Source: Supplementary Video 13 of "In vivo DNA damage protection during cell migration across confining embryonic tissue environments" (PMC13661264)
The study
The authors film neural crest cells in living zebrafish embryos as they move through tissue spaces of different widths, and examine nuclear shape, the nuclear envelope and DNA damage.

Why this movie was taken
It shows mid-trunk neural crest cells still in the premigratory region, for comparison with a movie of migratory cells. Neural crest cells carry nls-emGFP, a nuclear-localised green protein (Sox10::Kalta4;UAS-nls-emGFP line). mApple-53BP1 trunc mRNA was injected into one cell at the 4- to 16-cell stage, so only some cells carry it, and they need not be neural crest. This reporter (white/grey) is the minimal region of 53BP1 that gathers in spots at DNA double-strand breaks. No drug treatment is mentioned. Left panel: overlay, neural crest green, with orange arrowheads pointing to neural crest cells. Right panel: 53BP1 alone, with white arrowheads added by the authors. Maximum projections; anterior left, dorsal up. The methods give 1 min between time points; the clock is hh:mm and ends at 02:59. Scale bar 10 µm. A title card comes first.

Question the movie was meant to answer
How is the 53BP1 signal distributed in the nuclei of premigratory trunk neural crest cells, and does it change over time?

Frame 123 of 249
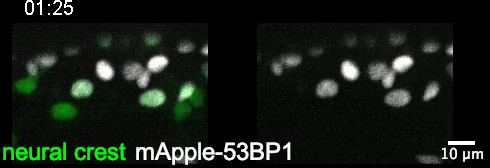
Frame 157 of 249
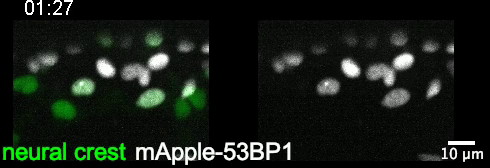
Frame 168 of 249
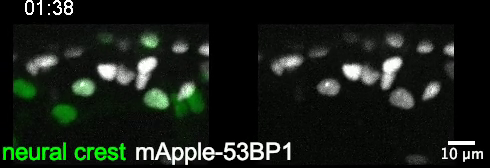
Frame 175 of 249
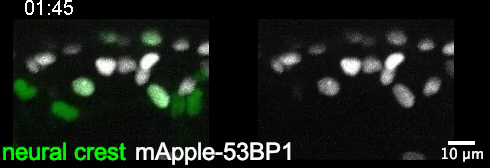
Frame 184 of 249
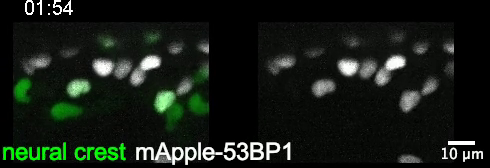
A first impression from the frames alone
A single transient 53BP1 focus arises in the less deformed crest nucleus as it acquires a shallow ventral indentation. In the frames, the reporter is grainy at 85 min, forms a compact dorsal spot by 87 min, weakens from about 99 min and is gone by about 112 min. The nucleus is usually oval, but the spot's onset roughly coincides with a shallow ventral indentation. A similar indentation at about 114 min, after the spot clears, brings no new spot. A focus in a little-deformed premigratory nucleus suggests an endogenous source such as replication stress, but a mild or depth-directed squeeze cannot be excluded. The roughly 25 min life suggests quick resolution, probably repair.

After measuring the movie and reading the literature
A brief DNA-damage spot in one premigratory nucleus
One neural crest nucleus that has not begun migrating forms a single DNA-repair-reporter spot for about 25 minutes, as a very shallow dent appears; four later dents brought no spot, the cause is untested, and the authors themselves marked and reported the spot.

What the movie cannot do comes first. It has no gammaH2AX, no cell-cycle marker and no depth, so the cause of the spot is untested, and everything below rests on one clear spot in one of two tracked crest nuclei.

Neural crest cells later squeeze under the somite, which might break their DNA. Here they have not yet entered that gap and carry a reporter that gathers at double-strand breaks. In one nucleus the brightest interior point rises from 1.24 +/- 0.04 times the median to 1.43 at 86 min, peaks at 1.84 at 92 min, weakens from about 99 min and is back to baseline by 112 min. The spot travels with the nucleus while mean signal stays level, so drift, gain or noise do not explain it; the still stretch around it is only a freeze for the arrowhead. It lies about 2 um inside the projected outline, not at the dorsal edge.

The shape link is weaker than a cause but not nothing. At onset the ventral outline dents by at most 0.4 pixel, about 0.15 um. No earlier four-frame window was as dented, and projected area falls about 6% from about five minutes before. These count against a purely shape-independent origin, and I had first understated them. Against a mechanical cause, dents of this size become common later: of six episodes one is at onset, one during the spot and four bring no new spot, some about twice as deep. Overall roundness at onset is ordinary. A mild squeeze, a rotation or chance all fit, and a squeeze along the viewing axis is not excluded.

Spots also occur in both other 53BP1 movies opened: one in a lobed nucleus in Video 12, one lobed and one roundish in Video 16. These are examples, not rates.

The best reading, about 60%, is a spontaneous short-lived focus not caused by the visible shape change. That it marks a real break, and that fading means repair, is inferred from the reporter's validation. Replication stress is one untested option; the nucleus neither grows steadily nor divides in three hours.

The source paper already reports the event: its arrowhead marks the spot, and its text describes foci lasting minutes in premigratory cells, citing this video, and no correlation between deformation and 53BP1 in migratory cells. Its figure images were not available here. The authors' reply in the peer review adds marker validation but no cause in the pages viewed. Spontaneous foci in nontreated cultured cells are known. Left over is one time course and one small coincident dent.

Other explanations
1. Mild or depth-directed squeeze, or delayed response to one (the 40-min circularity dip is 45 min earlier): about 25%. For: dent and area drop at onset. Against: four dents without a focus; area only returns to its starting value; maximum projection hides depth.
2. Reporter condensate not at a break: about 10%. No gammaH2AX. Against: single, transient, while brighter nuclei show none obvious.
3. Artefact (debris, noise, bleed-through): about 5%. Against: the spot moves with the nucleus over more than 20 successive frames. Green at the spot cannot be judged, the overlay nears saturation.
Within the best reading, replication stress is one possible cause with no evidence for it in the movie: no cell-cycle marker, no steady growth of the nucleus and no division in 3 h. Oxidative, transcriptional or light-induced breaks are equally open.

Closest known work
PMC13661264 (opened, source): nearest. Same video and focus, minutes-long foci in premigratory cells, no correlation of deformation with 53BP1 in migratory cells. Left over: only the frame-by-frame time course and the small coincident dent in one cell.
PMC7555951 (opened, passages): 53BP1-GFP in cultured cells; nontreated cells average 2.3 foci per nucleus; irradiation-induced foci mostly tracked 20-80 min. Same reporter logic; not embryo.
PMC6251881 (opened, passages): 53BP1 foci with cell-cycle markers in mouse cells, including unirradiated; has the S-phase readout missing here.
PMC12268688 (opened, passages): similar in human stem cells and neural progenitors; discusses constitutive replication stress; not neural crest in vivo.
PMC3809393 (abstract only): spontaneous breaks, replicative models supported, different reporter.

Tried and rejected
My first draft called the dent no bigger than normal flicker and the area unchanged. Rechecking at three contour levels contradicted both: the dent is unusual against earlier frames, though not later ones, and area falls about 6%. Withdrawn. Also dropped: integer convex-hull concavity, too coarse; unsplit threshold tracking; an exponential decay fit with an implausible baseline; apparent green exclusion at the spot, overlay saturation; automated foci in other nuclei, overlap. Concavity could be measured in 157 of 177 time points. Posterior-nucleus shape has gaps where it touches its neighbour, so no comparison statistic was made.

